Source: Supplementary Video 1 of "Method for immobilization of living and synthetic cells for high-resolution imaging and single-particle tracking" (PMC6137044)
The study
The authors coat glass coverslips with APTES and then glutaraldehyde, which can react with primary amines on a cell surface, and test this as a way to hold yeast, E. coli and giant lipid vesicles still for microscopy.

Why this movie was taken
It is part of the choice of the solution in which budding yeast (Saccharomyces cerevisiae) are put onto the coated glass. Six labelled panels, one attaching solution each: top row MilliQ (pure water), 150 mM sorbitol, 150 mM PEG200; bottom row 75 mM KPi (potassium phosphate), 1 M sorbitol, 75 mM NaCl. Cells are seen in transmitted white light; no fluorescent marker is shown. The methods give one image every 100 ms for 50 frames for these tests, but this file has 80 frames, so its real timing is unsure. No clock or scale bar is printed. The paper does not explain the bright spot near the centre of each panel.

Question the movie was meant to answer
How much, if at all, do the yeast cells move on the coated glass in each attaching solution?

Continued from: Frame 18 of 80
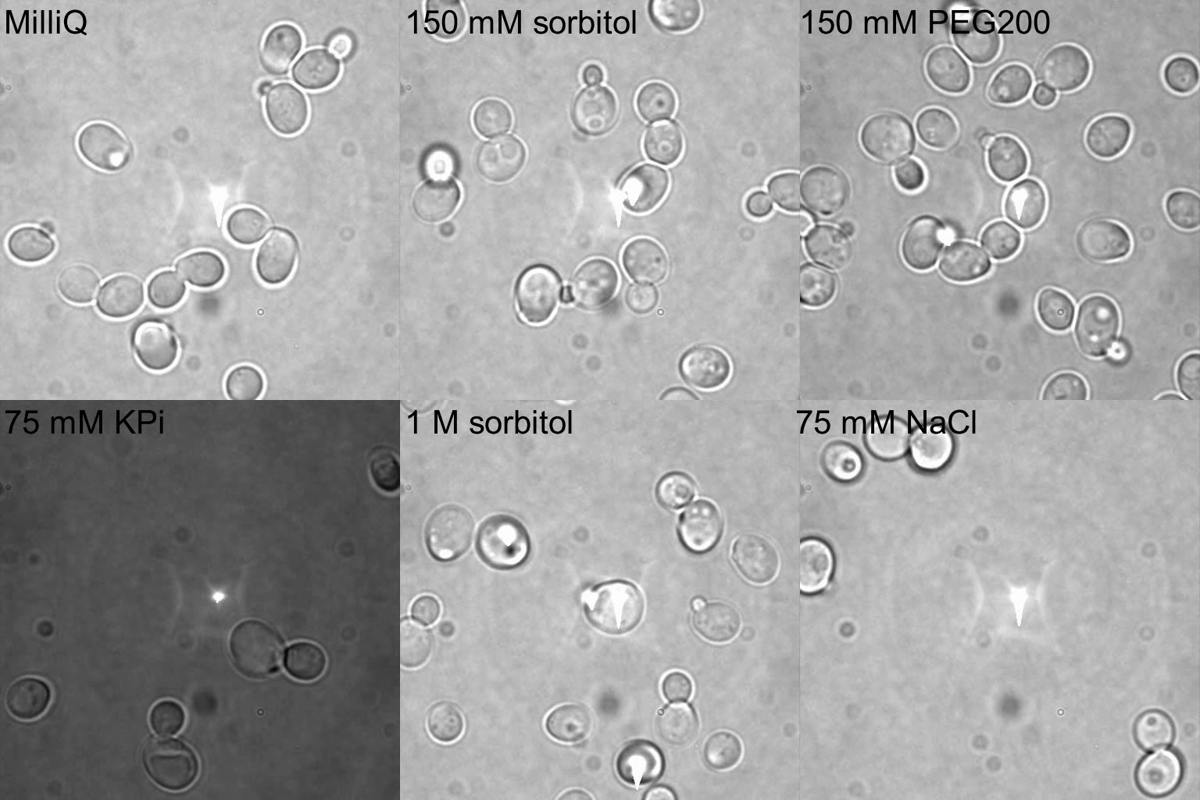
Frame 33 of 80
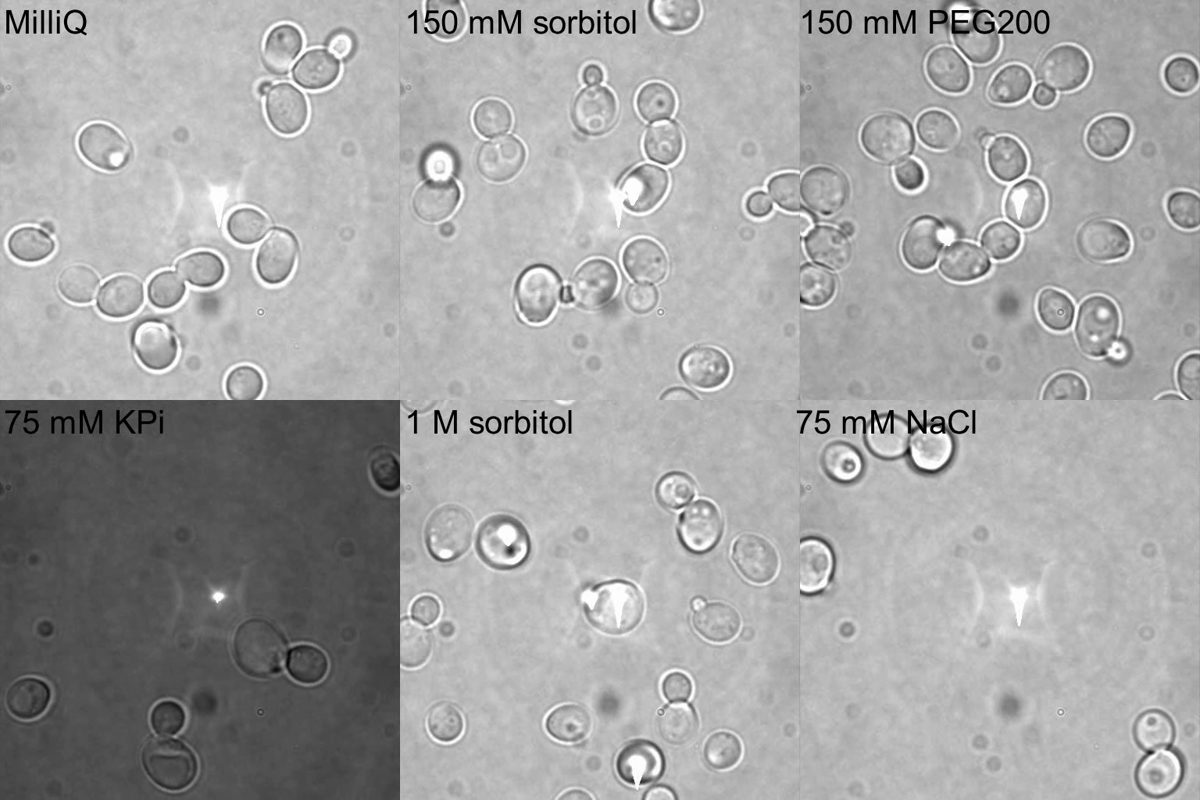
The upper KPi pair makes its main move here, shifting by about six percent of a cell width and turning by four to five degrees. Its partners keep their separation and turn together, so they behave as one rigid body, probably joined by a stiff bud neck on a small or soft contact. The lower KPi pair swings out by a few percent and back, while the KPi single cell holds its place.

In NaCl, the upper pair's brighter cell swings away by six to seven percent and returns most of the way, pivoting on its paler partner, and the lower pair rocks again. The PEG200 edge cell makes a similar excursion and return. Reversal suggests that many loose cells are still restrained or by chance wander back, whereas the upper KPi pair has not returned.

If images are 100 ms apart, about 2 s have passed, and a free cell should have wandered 0.3–0.4 µm and turned about 10°. The upper KPi pair has moved about that far, so it may be free. The oval singles in water and PEG200, and all cells in both sorbitol solutions, have moved far less, so restraint by the glass is likely for them.

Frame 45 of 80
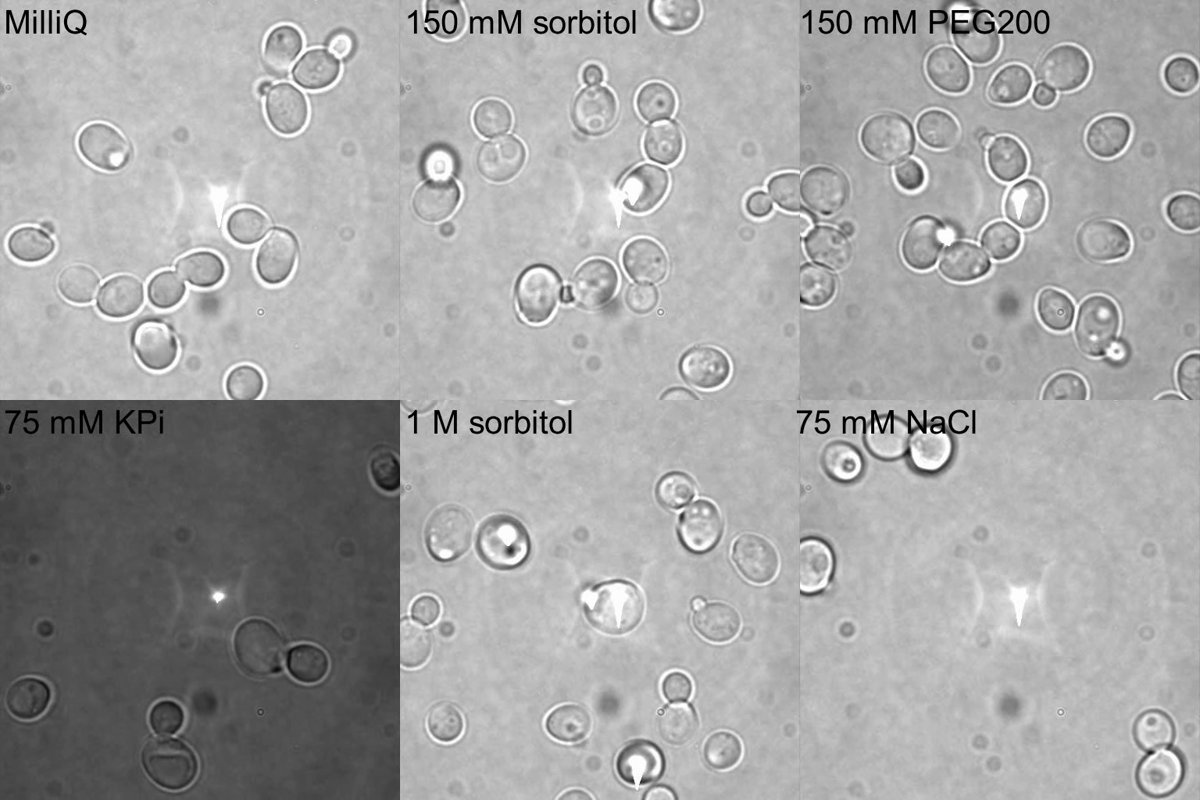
The PEG200 cell at the field's edge is now the most mobile yeast. It shifts by about eight percent of its width, with an apparent turn of several degrees, while the oval cell nearest it stays fixed. Over short stretches it moves about as fast as a free yeast near glass should, so it may have no lasting bond. The PEG200 bud keeps rocking with its mother by a few percent, always near the same place, which fits a tethered pair better.

In KPi, the upper pair stays in its new position and turns back by one to two degrees. The slight change in how its partners lie is what turning of a rigid pair would give, so no bending at the bud neck is needed. The lower KPi pair moves by two to three percent. In NaCl, both pairs keep swinging by one to two percent, and the lone cell does not follow.

Loose cells therefore occur in NaCl, KPi and PEG200, with only slight trembling of two cells in water and none resolvable in either sorbitol. Salt cannot be the sole reason for looseness, since PEG200 carries almost no ions.

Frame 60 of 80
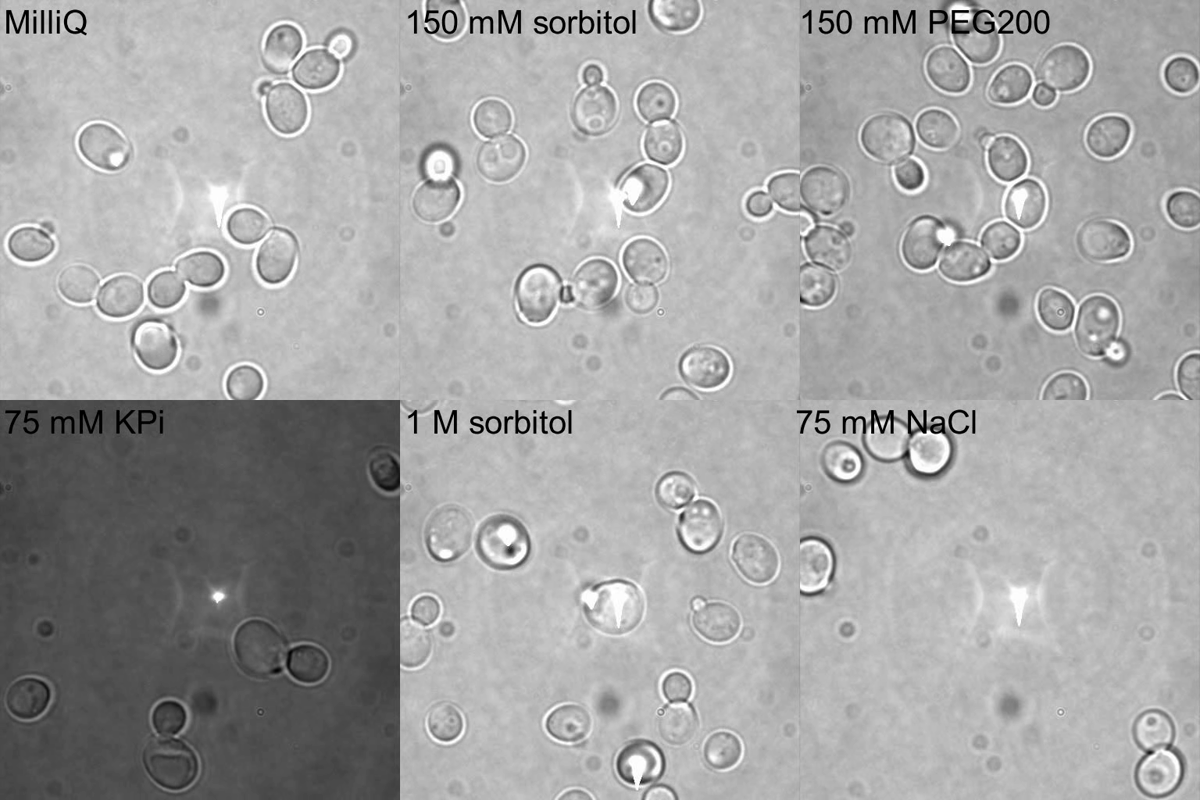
The upper NaCl pair makes its largest swing so far. Its brighter cell moves about seven percent of its width outward and toward the lone cell, most of it late in this stretch, and turns by about three degrees. Its paler partner moves only two to three percent, so the pair chiefly pivots about the paler cell, probably the better-held one. The lone cell keeps its place and its round body, so flow or stage drift fits poorly.

In KPi, the smaller cell of the lower pair swings sideways by about five percent of its width. The larger cell turns by a degree or two in the same sense and the distance between them does not change, so this is a rigid pair turning rather than bending at the neck. In PEG200, the edge cell travels back nearly as far as it had gone out.

If images are 100 ms apart, a free cell could move this far in the interval, so these excursions alone do not prove a tether. The many unmoved, unturned cells in water, both sorbitol solutions and PEG200, singles included, remain the strong evidence that the coated glass holds most yeast.

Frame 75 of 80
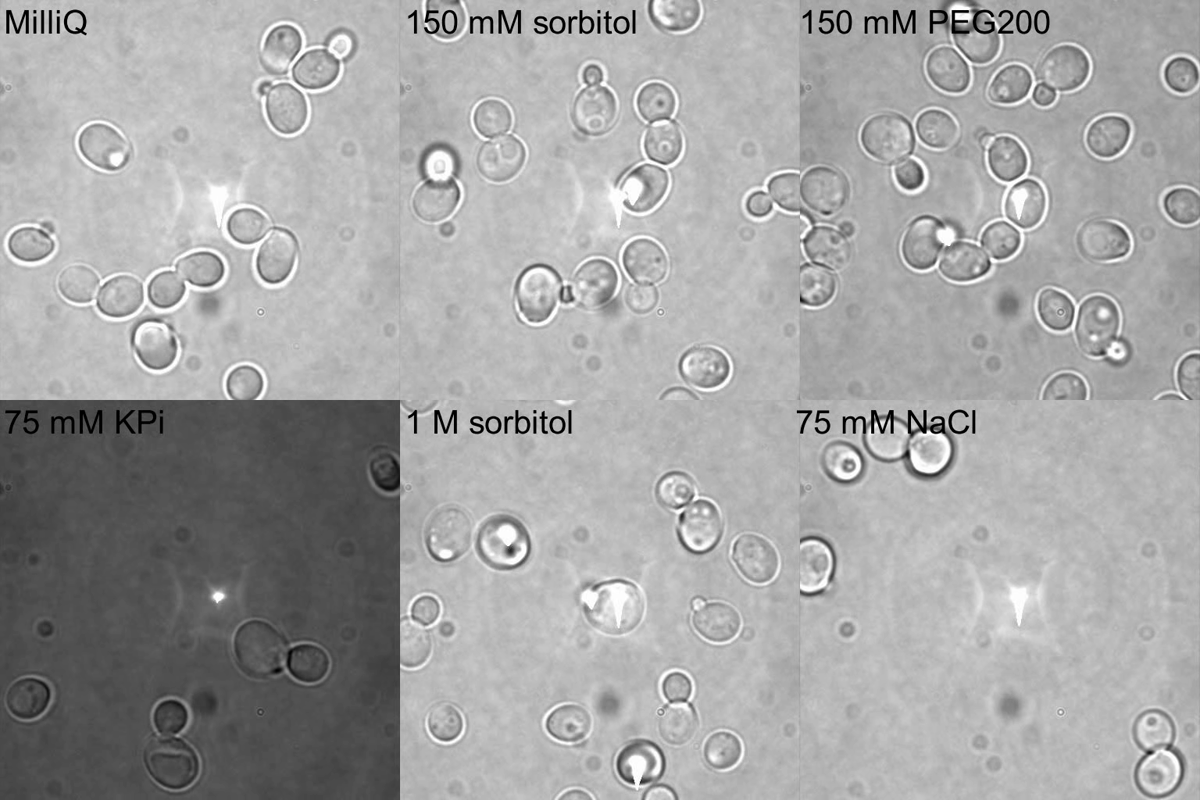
The NaCl upper pair stays in its displaced position. Its brighter cell goes slightly further out, then returns by about one percent of its width, while the lone cell and its round body do not move. The earlier swing has therefore not been undone. It could mark a new resting position on a changed contact, or simply slow wandering of a weakly held pair.

Two PEG200 cells at opposite edges of the field carry most of the motion now. One is a bright, partly hidden cell that shifts markedly with a smaller movement of its neighbour. The other is the loose edge cell, which moves by about six percent of its width. In KPi, the lower pair moves on by two to three percent and turns a little further. The band inside its larger cell, perhaps a vacuole edge, tilts in the same direction, so whole-cell turning explains at least part of its change.

Water cells apart from two that tremble by one to two percent, and all cells in both sorbitol solutions, stay put. If images are 100 ms apart, a free single cell should by now have wandered 0.5–0.6 µm and turned about 15°. So many still single cells make restraint by the glass likely, but cannot separate covalent bonds from charge attraction or other adhesion.

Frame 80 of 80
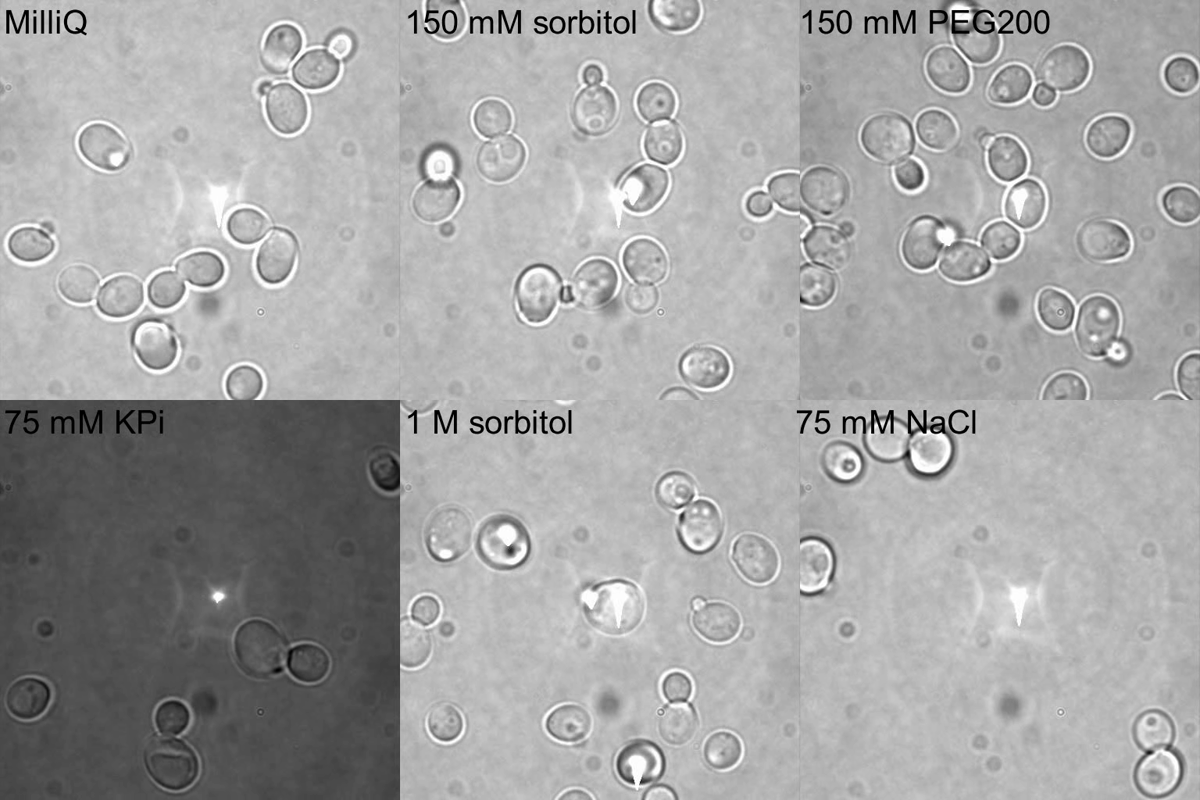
The lower KPi pair ends the movie still turning. Its smaller cell swings further, to about a tenth of its width from where it began, and the larger cell turns with it. The pair's axis is now about 4–5° from its starting angle, and the band inside the larger cell slopes the same way by a few degrees. Whole-pair rotation thus accounts for much of the band's change without any vacuole movement. The NaCl upper pair swings back by two percent but stays about a tenth of a cell width from its starting place, and the PEG200 edge cell moves by four percent.

Across the movie, cells in both sorbitol solutions show no resolvable movement beyond about one percent of a cell width, and twelve of the fourteen cells and buds followed in water are just as still. The other two tremble by one to two percent. In PEG200, most are fixed but about five cells or buds are loose. In KPi, both complete pairs move, and in NaCl both pairs pivot. Charge screening could weaken attachment in salt, but PEG200 has few ions, so local differences in wall contact or coating probably matter too. One field per solution cannot rank the solutions, and stillness alone cannot show which bond holds the cells.

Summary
Budding yeast cannot swim or crawl, so whole-cell shifts here come from thermal jostling, flow or drift. The coated glass probably holds them through wall mannoproteins, by glutaraldehyde reacting with amines, charge attraction, or both; phosphate on the mannan is known to give the wall negative charge (PMC5681524). Most cells in water, sorbitol and PEG200 keep their place and angle from frame 1 to 80, and optical marks stay fixed, so stage drift is negligible.

A minority move, each independently of its neighbours. In NaCl, the upper pair's brighter cell swings out around frames 24–28, returns by about frame 36, swings out further near frames 58–60 and ends about a tenth of a cell width away, while the lone cell beside it stays within one percent. The lower NaCl pair pivots back and forth about its paler cell. In KPi, the upper pair shifts by about six percent of a cell width by frame 33 and does not return, and the lower pair swings out more than once before ending turned by 4–5°. In PEG200, an edge cell wanders by up to about an eighth of its width, a mother and bud rock together, and other cells shift by a few percent or more. No tracked cell leaves. The 80 frames hold only 50 different images, so if those are 100 ms apart the movie lasts about 5 s.

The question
Largely answered for these fields. No cell in 150 mM or 1 M sorbitol moves by more than about one percent of a cell width. In water, twelve of fourteen followed cells and buds are still and two tremble by one to two percent. In PEG200, most are still but about five cells or buds are loose. In KPi, both complete pairs move by up to about a tenth of a cell width, and a cell at the field's edge trembles. In NaCl, both pairs pivot, the upper by up to about an eighth of a cell width, while the lone cell and a cell at the edge stay put. Compare frames 2, 24, 33, 48, 60 and 80. The paper's E. coli movie shows a related split: bacteria in 75 mM NaCl tumble while those in 150 mM sorbitol and water stay still. Salt screening could explain the looser pairs, but loose cells in PEG200 need another cause. One field and few cells per solution cannot rank the solutions or identify the bond.

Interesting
1. Loose pairs turn as rigid bodies. In both KPi pairs and the lower NaCl pair, the partners keep their distance and turn with their common axis, and the PEG200 mother and bud nearly do. The bud neck or contact is probably stiff, with one small patch on the glass as pivot. Confidence is high for rigid turning, moderate for a single patch. Interference-reflection imaging would show the contact area.

2. Loose cells may be held differently. The lower NaCl pair and the PEG200 bud keep returning near the same place, as on a short tether, whereas the upper KPi and NaCl pairs keep spreading and the PEG200 edge cell at first moves nearly as fast as a free yeast should. Confidence is low, since each is one short track and no scale bar is given. Longer recording at known timing and gentle flow would separate a tether from weak, free diffusion.

3. Neighbours in one solution differ sharply in mobility, in PEG200 and NaCl alike. Uneven coating, wall chemistry or cell height could matter as much as salt. The difference is clear, its cause unknown. Labelled mannoproteins, a salt series on one coated slide and many fields per solution would separate these.

